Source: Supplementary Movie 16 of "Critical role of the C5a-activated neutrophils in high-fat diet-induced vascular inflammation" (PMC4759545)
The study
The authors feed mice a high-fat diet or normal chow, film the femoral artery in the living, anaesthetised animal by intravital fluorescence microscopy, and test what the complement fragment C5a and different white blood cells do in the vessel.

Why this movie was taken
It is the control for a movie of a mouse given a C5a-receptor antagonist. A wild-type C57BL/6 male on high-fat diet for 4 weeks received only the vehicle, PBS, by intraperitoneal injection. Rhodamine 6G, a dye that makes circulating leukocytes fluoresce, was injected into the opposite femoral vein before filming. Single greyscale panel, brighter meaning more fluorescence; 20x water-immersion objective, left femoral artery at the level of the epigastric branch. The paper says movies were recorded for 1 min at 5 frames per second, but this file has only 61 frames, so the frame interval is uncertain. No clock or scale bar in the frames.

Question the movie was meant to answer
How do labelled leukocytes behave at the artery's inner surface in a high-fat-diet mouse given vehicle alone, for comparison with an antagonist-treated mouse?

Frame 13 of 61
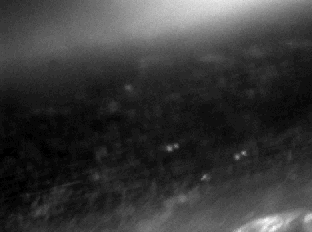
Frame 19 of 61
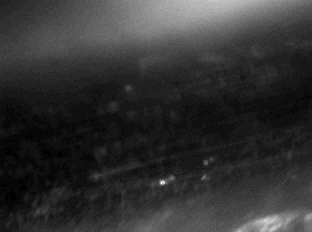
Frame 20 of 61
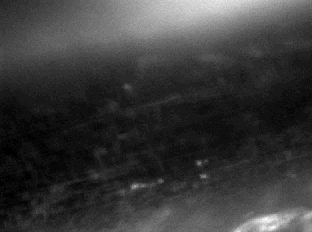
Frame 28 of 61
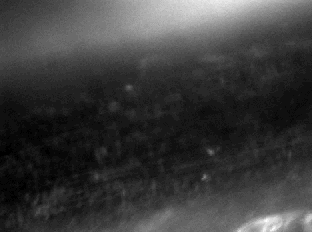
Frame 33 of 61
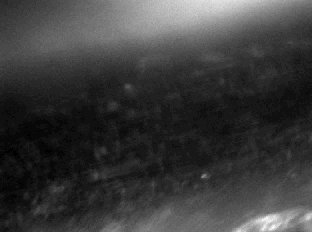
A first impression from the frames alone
Rollers that share a frame often split into two images with the same brightness order, and this order changes slowly through the movie, as if steps were timed by the heartbeat. Seen: a roller usually appears as two compact images, not as an even smear, so it pauses, jumps and pauses within one exposure. In frames 13, 16, 18, 19, 21 and 23 two cells at different sites both have the brighter image downstream. In frames 36-38 both visible rollers are mostly single. In frames 47-49, 52, 54 and 59 the brighter image is mostly upstream. If each bond failure set its own timing, the brightness order should vary independently between cells. Inference: the jump is triggered at a shared moment, probably systole. The slow change in order would then be a beat between heart rate and frame rate, with individual bonds setting how far each cell jumps rather than when. This adds to the notes, which stressed independent speeds and only guessed at heartbeat pauses. Against it: in frame 61 two cells show opposite orders, and in frame 4 the two pairs are not clearly alike. Camera frame blending or strobing could also give shared ratios.

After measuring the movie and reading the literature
Rolling white cells hop to a shared clock
In one movie of a mouse leg artery, slow white blood cells rolling along the wall stop and hop about once per video frame, and cells visible together usually hop at nearly the same moment, as a heartbeat would cause, although the heartbeat itself was not recorded.

Slow white blood cells in this mouse femoral artery do not slide along the wall. Each is recorded as two compact spots per frame, and the leading spot of one frame is the trailing spot of the next. This match is within 1 px in 19 of 33 links, all from four cells; in the clearest one it holds in 12 of 12, with hops of 5-10 px. Those cells rest, hop once per frame, and rest again. Most links from faster cells do not match so well, so the statement covers slow rollers only.

The first reader's point was that cells hop together. In 12 of 13 same-frame pairs the share of light in the downstream spot agrees within 0.1; frame 61 disagrees. That is only 8 cells in 5 pairings. The mean difference is 0.059, against 0.18-0.19 when frames are shuffled or whole tracks are shifted in time. A detector needing no hand tracking agrees (0.088 against 0.208). The shared value drifts from one half to about three quarters by frame 21, rollers are mostly single near frames 36-41, and later the trailing spot is brighter. A clock 1-2% faster than the camera would do this. Against it, the late frames are scattered and the triple images come later than expected.

Simple artefacts were tested. Neighbouring frames have independent noise in cell-free tissue, where even a 90/10 simulated blend would show. A stationary cell keeps its shape while rollers change order, in the frame groups that could be fitted, and in Movie 10 stuck cells stay single beside double rollers. Lamp flicker or odd readout remains possible.

The heart as the clock is untested. At the stated 5 frames per second the clock would run near 305 per minute, reasonable for an anaesthetised mouse, but no ECG or pressure trace exists, and only about one drift cycle was filmed. That bonds set hop length is also untested.

Repeats are weak: Movie 10 agrees in 2 of 2 pairs with a different drift; Movie 7 gives p=.087; Movie 5 shows nothing, with little power; Movies 13 and 15 could not be tested.

Figure 3e, which shows this experiment, plots counts only; Figure 1, the supplement and keyword passages hold no step timing. The nearest paper opened, PMC7010807, treats heart motion as an imaging obstacle. Six searches found no pulse-locked hops in arterial rollers, though physics would predict them.

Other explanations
1) Blending of camera frames in the file: neighbouring frames would share noise. In cell-free tissue the median lag-1 correlation is -.002, like lags 2-10; simulated blends give .458 (60/40) and .105 (90/10). Linear blending under 3%. The lumen shows .076 at lag 1, but similar values at lags 2 and 3, so persistent texture rather than blending. 2) Wall or tissue shaken between two positions: would double adherent cells and give non-cumulative steps. The stationary cell near (204,177) keeps a lobe ratio of .19-.27 in the four frame groups that fitted stably (f18-50) while rollers swing from about .7 to .2; 3 of 7 groups failed or wandered. In Movie 10 adherent cells stay single in f51-52 beside double rollers. As main cause under 7%; a sideways shift of about 1.5 px between frames could be wall pulsation. 3) Flickering light or partial readout straddling frame boundaries with smoothly moving cells: could mimic tiling and shared ratios. Triple images and a different drift in Movie 10 argue against; not excluded, about 15%. 4) Independent bond-limited steps: predicts uncorrelated ratios; against it p about .0001, but on 5 cell pairings; about 5%. 5) Ventilator or breathing as clock if the frame interval is near 1 s: about 8%. 6) Two adjacent cells read as one: cannot explain whole tiled tracks; may explain f43 and f61.

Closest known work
Nearest opened: PMC7010807 (passages), a review of leukocyte imaging in the beating heart. Same: rhodamine-6G rollers and cardiac timing; it states that heart motion prevented sequential beat-to-beat recording of such cells. Differs: coronary microvessels, motion treated as an imaging problem, no pulse-locked steps in the passages read. Left as new: shared-time hops of slow rollers in a conduit artery. Openings only, not read in full: PMC3098847 (femoral artery intravital counts), PMC5663538 and PMC10164934 (selectin rolling in vitro), PMC6706128 (ex vivo pulsatile femoral artery). Stop-and-go selectin rolling and force-dependent release are textbook knowledge, so pulse-timed steps are expected. Six searches of open papers cannot show absence from all print.

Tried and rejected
Frame blending (noise test with simulated blends as control). Streak-ghost test: lag-1 excess over lag 3 along the flow angle (.19 vs .11), which goes slightly the way blending would but is confounded by persistent lanes. Wall-texture registration: drift of 1-3 px shared by muscle and wall, no resolved pulsation. Linear unwrapping of the whole drift fitted poorly (residual .27). The summary '85% of travel inside hops' was dropped because some links are mismatched. An earlier statement of mine that the triple images fall at the wrap is withdrawn: they come late. A first shared-spot detector in other movies was dominated by stalled cells near .5 and replaced.

